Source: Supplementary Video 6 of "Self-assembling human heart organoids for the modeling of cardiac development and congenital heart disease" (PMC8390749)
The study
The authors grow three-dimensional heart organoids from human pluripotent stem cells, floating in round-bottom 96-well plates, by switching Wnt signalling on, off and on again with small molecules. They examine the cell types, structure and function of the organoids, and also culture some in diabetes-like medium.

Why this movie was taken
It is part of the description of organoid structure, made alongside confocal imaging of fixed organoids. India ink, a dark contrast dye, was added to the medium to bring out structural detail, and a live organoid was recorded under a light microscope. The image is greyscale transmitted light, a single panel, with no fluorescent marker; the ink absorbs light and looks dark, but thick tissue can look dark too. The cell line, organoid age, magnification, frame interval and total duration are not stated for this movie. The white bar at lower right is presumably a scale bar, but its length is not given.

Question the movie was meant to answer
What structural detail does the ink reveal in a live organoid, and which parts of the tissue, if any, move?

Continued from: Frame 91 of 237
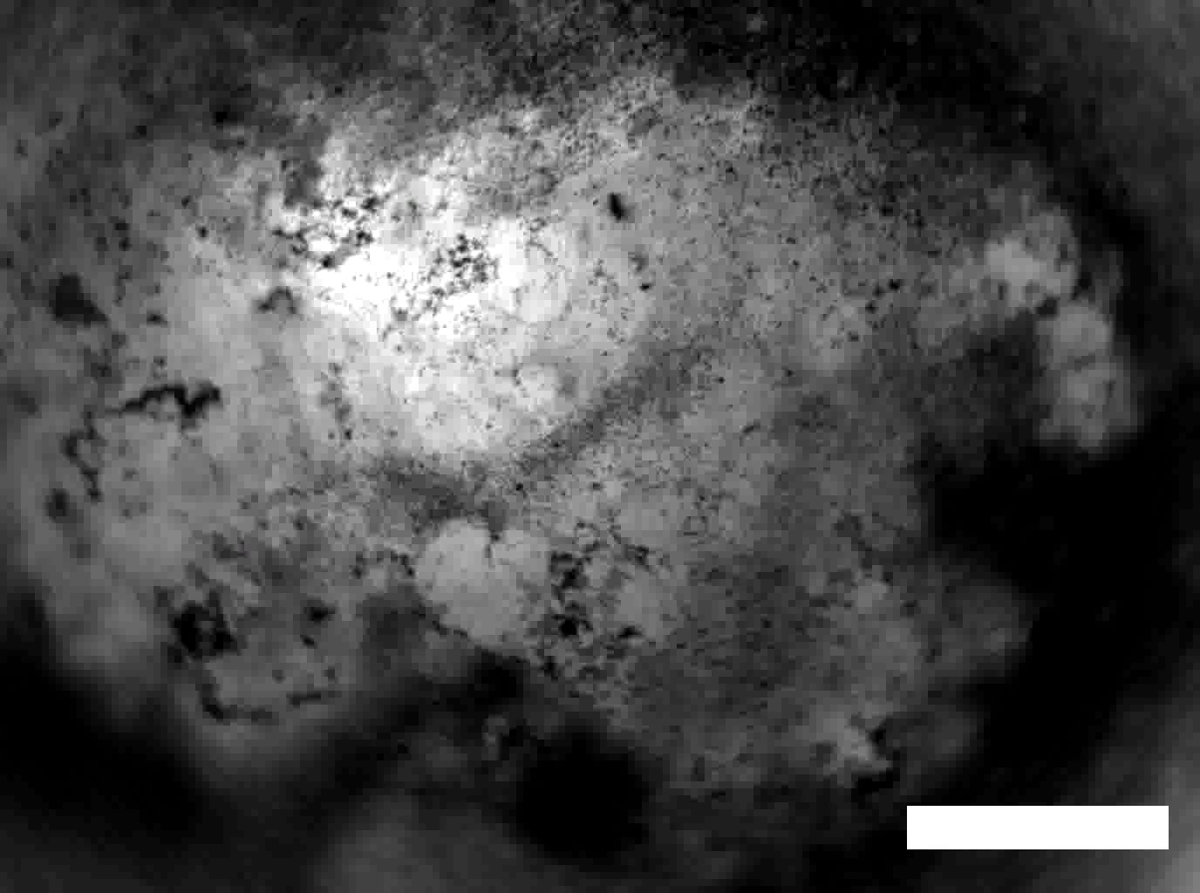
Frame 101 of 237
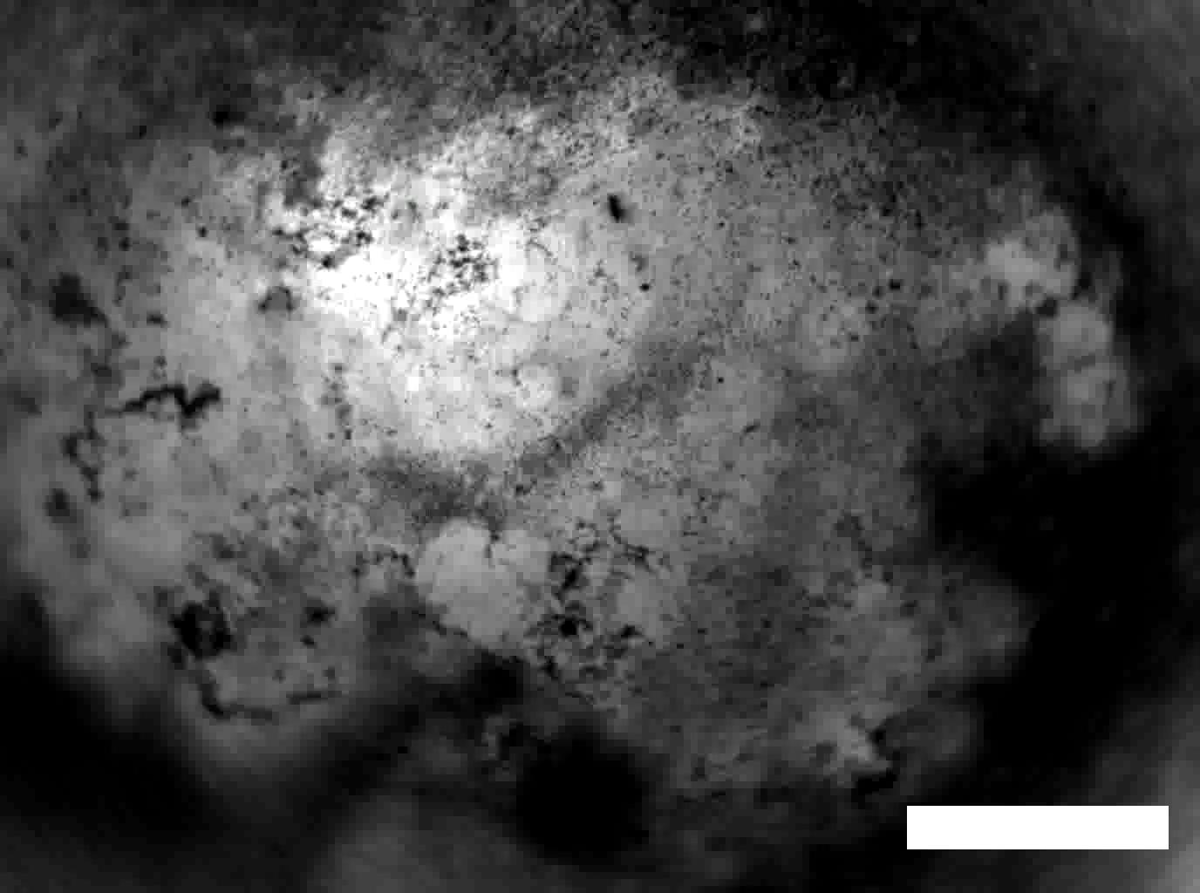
The organoid rests after its third beat, with no new contraction. The elongated speck, the central ink clusters and the small pale lobes keep their spacing throughout, so in-plane recoil is complete. The chain of ink on the lower flank becomes only slightly more continuous, consistent with the last of the slow settling in depth. Fine specks look a little softer at the end, but the larger deposits have not moved, so this is probably compression rather than the start of another beat.

The ink adds one detail: after three beats the same deposits occupy the same places, and the pale lobes have not visibly filled with carbon. The twitches therefore neither dislodge the particles nor visibly draw them inward, as expected if they adhere to an intact outer cell layer. Fluid could still move within closed internal chambers, which ink outside would not reveal. The cardiomyocytes are presumably repolarised, with calcium low, awaiting the next spontaneous depolarisation.

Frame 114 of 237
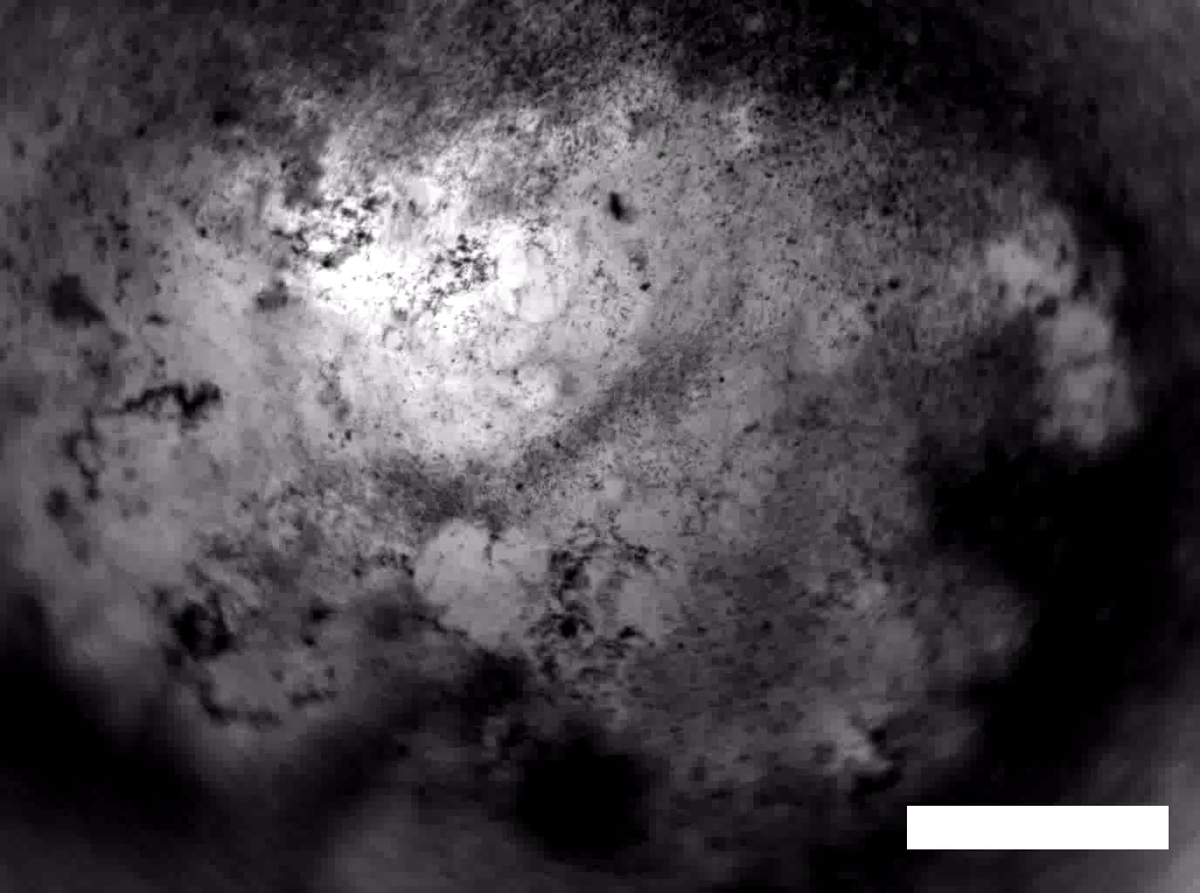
The organoid beats a fourth time, about 27 frames after the third, and its contraction follows the same pattern as before. Within about two frames the elongated speck swings inward; the displacement is largely held for about two frames more and the speck is almost home after another two. The paired lobes below the thin region shift very slightly away from it, later than the speck, so they are probably dragged.

The timing differs across the tissue. The flank and the thin region move first, and the dense margins follow by a little under one frame, as in the earlier beats. Excitation spreading from cell to cell would do this, but so would slow dragging of passive tissue. Relaxation is staggered in the same order: the flank has already recoiled past rest while the dense margin is still displaced. The flank's crease chain is mostly redrawn at the end, whereas a dark ring of ink beside the thin region recovers its sharpness more slowly.

Four similar beats strengthen the case for one dominant spontaneous pacemaker exciting a coupled cardiomyocyte network, although electrical conduction is not shown directly and the rate stays unknown.

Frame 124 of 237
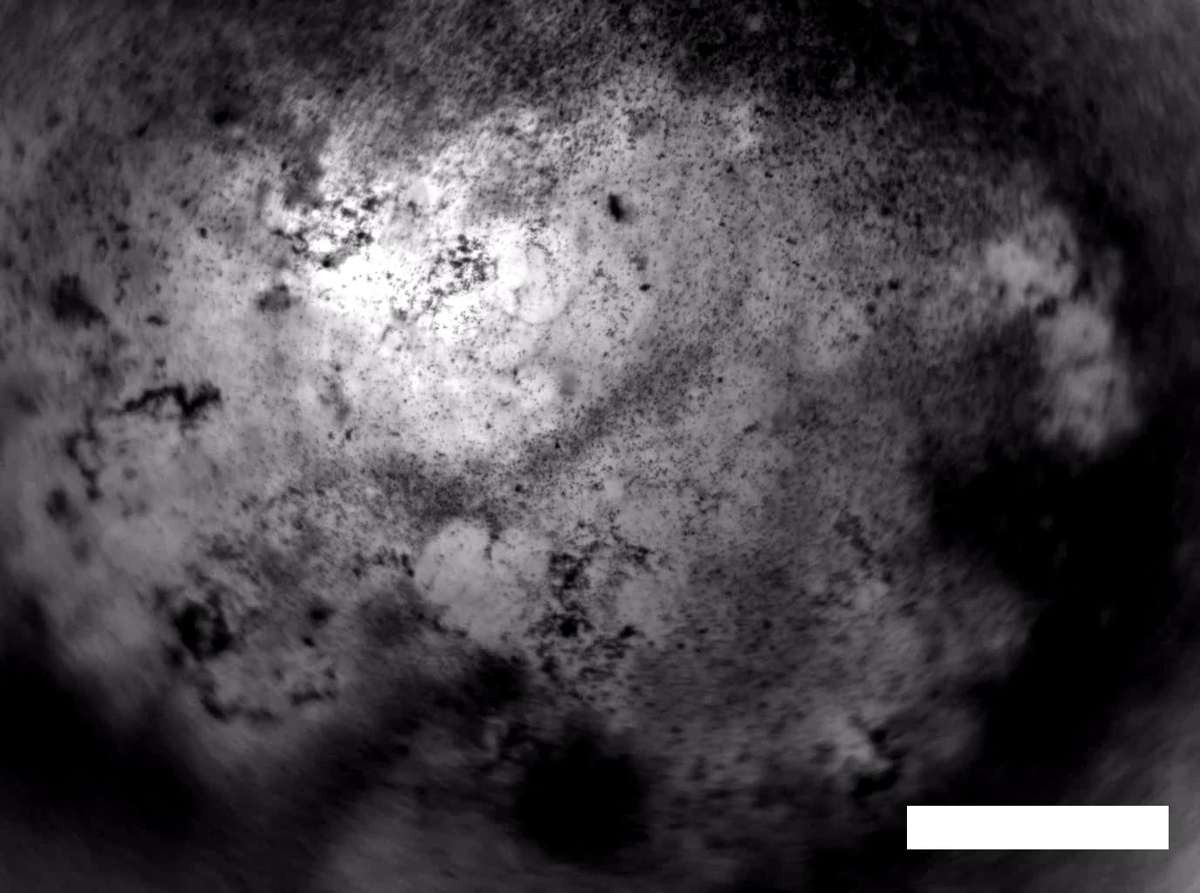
The organoid rests after its fourth beat, with no new contraction. The elongated speck, the kinked crease on the flank and the paired lobes below the thin region hold nearly the same spacing, while the lower flank's ink chain creeps by under 1% of the scale bar. Only a faint slow tail of relaxation therefore remains, leaving the cardiomyocytes presumably repolarised until the pacemaker next fires.

Fine carbon specks and the thin rims of the rounded lobes become crisper across much of the tissue partway through, without moving. Because this is abrupt and widespread, it is probably refreshed video compression, which supports the earlier view that the softening specks were not leaving the surface. The clearer detail shows rounded, smooth-rimmed bodies in the thin region and sparse stippling over the pale lobes, consistent with ink resting on an intact cell layer. Whether they are fluid-filled vesicles or solid cell clusters remains open.

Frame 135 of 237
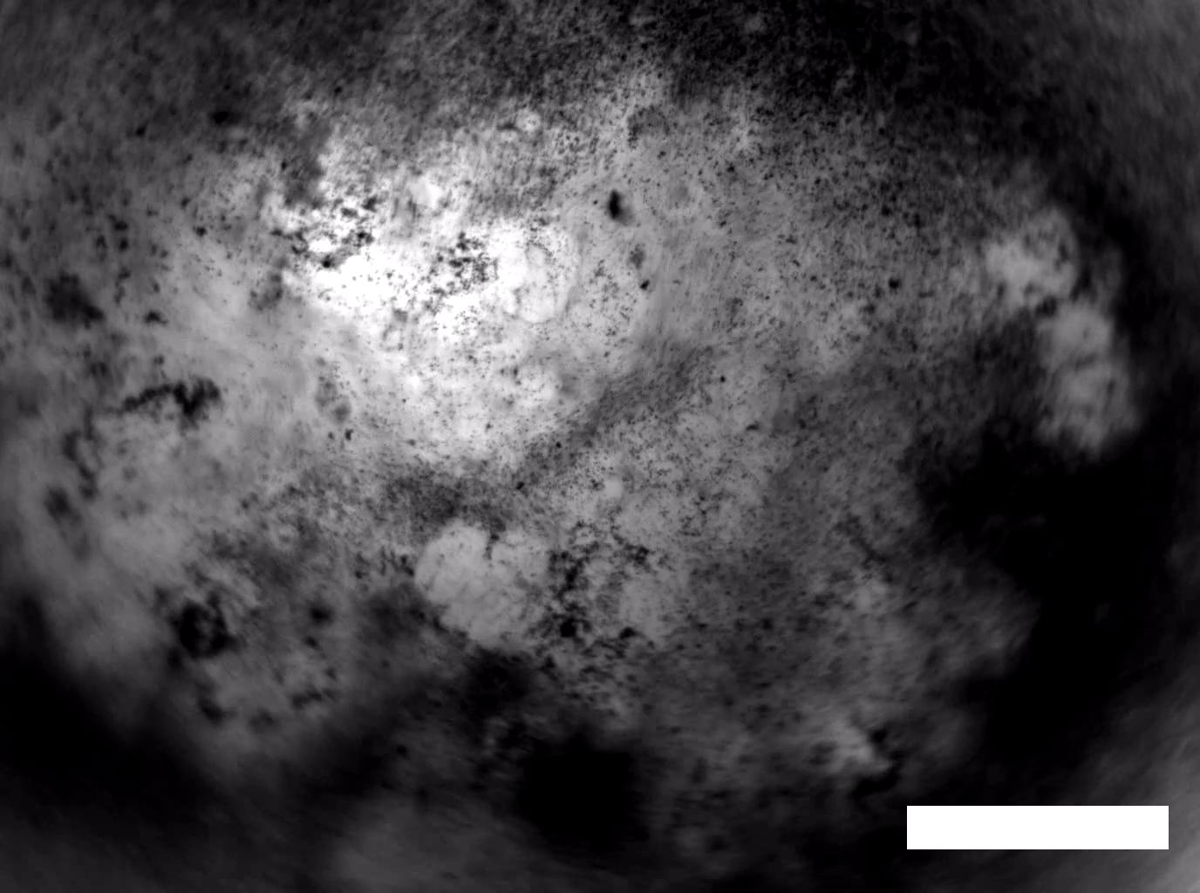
The organoid beats a fifth time, about 27 frames after the fourth, with the cardiomyocytes shortening quickly and the tissue recovering more slowly. The elongated speck is nearly still until frame 128, fully displaced inward by about frame 131, partly back two frames later and essentially home by the end. The even spacing supports a fairly regular spontaneous rhythm, probably set by one dominant pacemaker.

The contraction is widespread rather than confined to the thin region: the dense margin beside the outlying lobes closes in by about 8% of the scale bar, slightly more than the speck, and the flank's crease and lower chain approach each other. The flank then recoils past its resting place while the margin is still coming back. At the end the crease and chain remain blurred, and the pale lobes around the thin region look crisper than at rest, so the wall probably also flexes in depth. The outlying lobes hardly shift and the paired lobes below move only slightly, so these patches deform little in the plane, although contraction along the viewing axis there cannot be excluded.

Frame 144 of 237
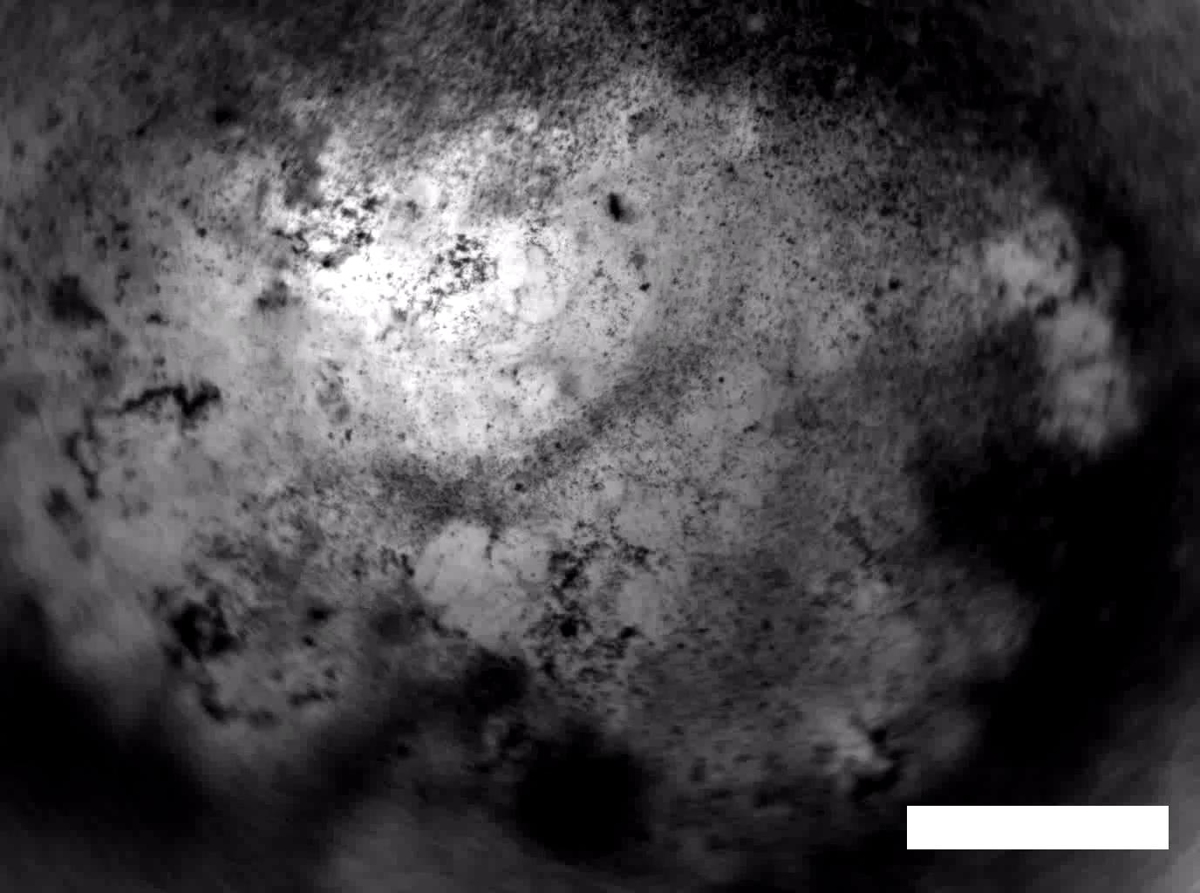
The organoid relaxes after its fifth beat and enters another pause. The elongated speck and the central ink clusters nearly hold their spacing, but other tissue is still recoiling: the dense margin covers its last stretch outward, about a seventh of its stroke, and the flank's crease and lower chain, which had overshot, creep back toward each other. The blurred crease becomes a continuous kinked line and the chain closes further into a loop, while the small pale lobe at the far edge of the thin region loses its crisp outline. These opposite changes repeat those after earlier beats, as expected if one flexed wall returns to its resting curvature as well as sliding back sideways.

The dark band bordering the thin region also looks better defined, although the specks along it stay put. It may be a furrow or thicker ridge regaining its resting shape, but ink and tissue thickness cannot be separated here. Myosin force has probably already fallen as calcium was cleared, leaving passive viscoelastic recoil of cells and matrix to finish the cycle.

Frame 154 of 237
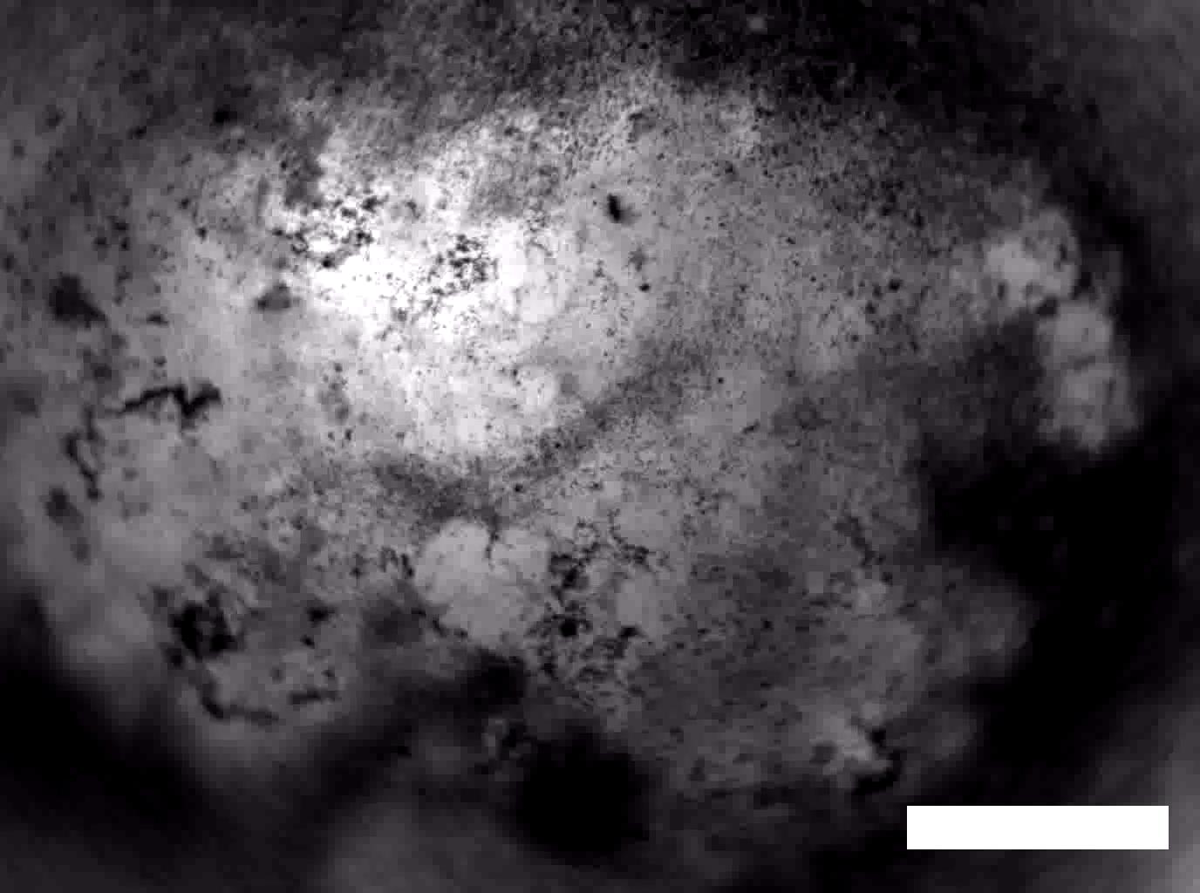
The organoid rests after its fifth beat, with no sixth contraction yet. The elongated speck, the central ink clusters and the paired lobes below the thin region hold their positions, while the flank's kinked crease and the chain below it gain only a little more definition, mostly in the first half of the interval. The wall has therefore nearly finished its slow settling in depth. The later, abrupt change in fine texture across the tissue is a video compression refresh and says nothing about the cells.

By the end, about 23 to 26 frames have passed since the fifth beat began, close to the earlier gaps, so a steady pacemaker should be near threshold; a somewhat longer pause would still fit the spread so far. The cardiomyocytes presumably have low calcium and recovered sodium channels, ready to be excited. The cleft between the paired lobes keeps its dark ink line, while their faces stay pale, consistent with carbon lodged in a fold between intact surfaces.

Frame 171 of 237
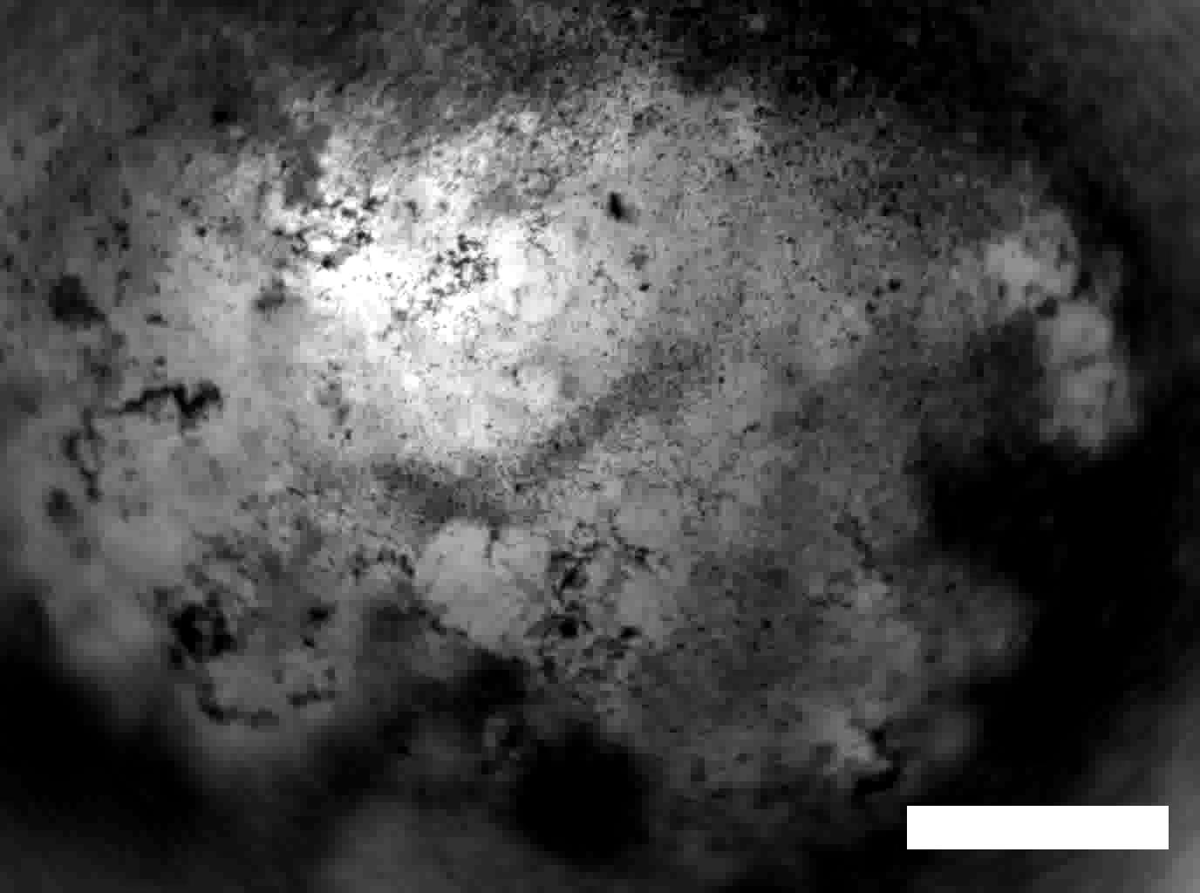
The organoid beats a sixth time, when the earlier gaps predicted, and is close to rest by the end. The elongated speck has moved inward by frame 157, is partly back three frames later and home by frame 163. The gap from the fifth beat is about 27 frames, so the rhythm remains regular, as expected if one pacemaker region repeatedly captures the coupled cardiomyocytes.

A round pale lobe at the far edge of the thin region becomes crisp during contraction and early recoil, then fades once the speck is home. The flank's crease and lower chain move toward each other with the beat and recoil past rest, while the dense margin beside the outlying lobes closes in about a frame later and returns last. The flank creases and the specks along the dark furrow regain sharpness only gradually, although compression may exaggerate the furrow's change. One beat therefore deforms the wall over a wide area, sideways and probably in depth; the furrow may act as a passive hinge or contain muscle, which cannot be distinguished without a marker. The cleft between the paired lobes hardly shifts.

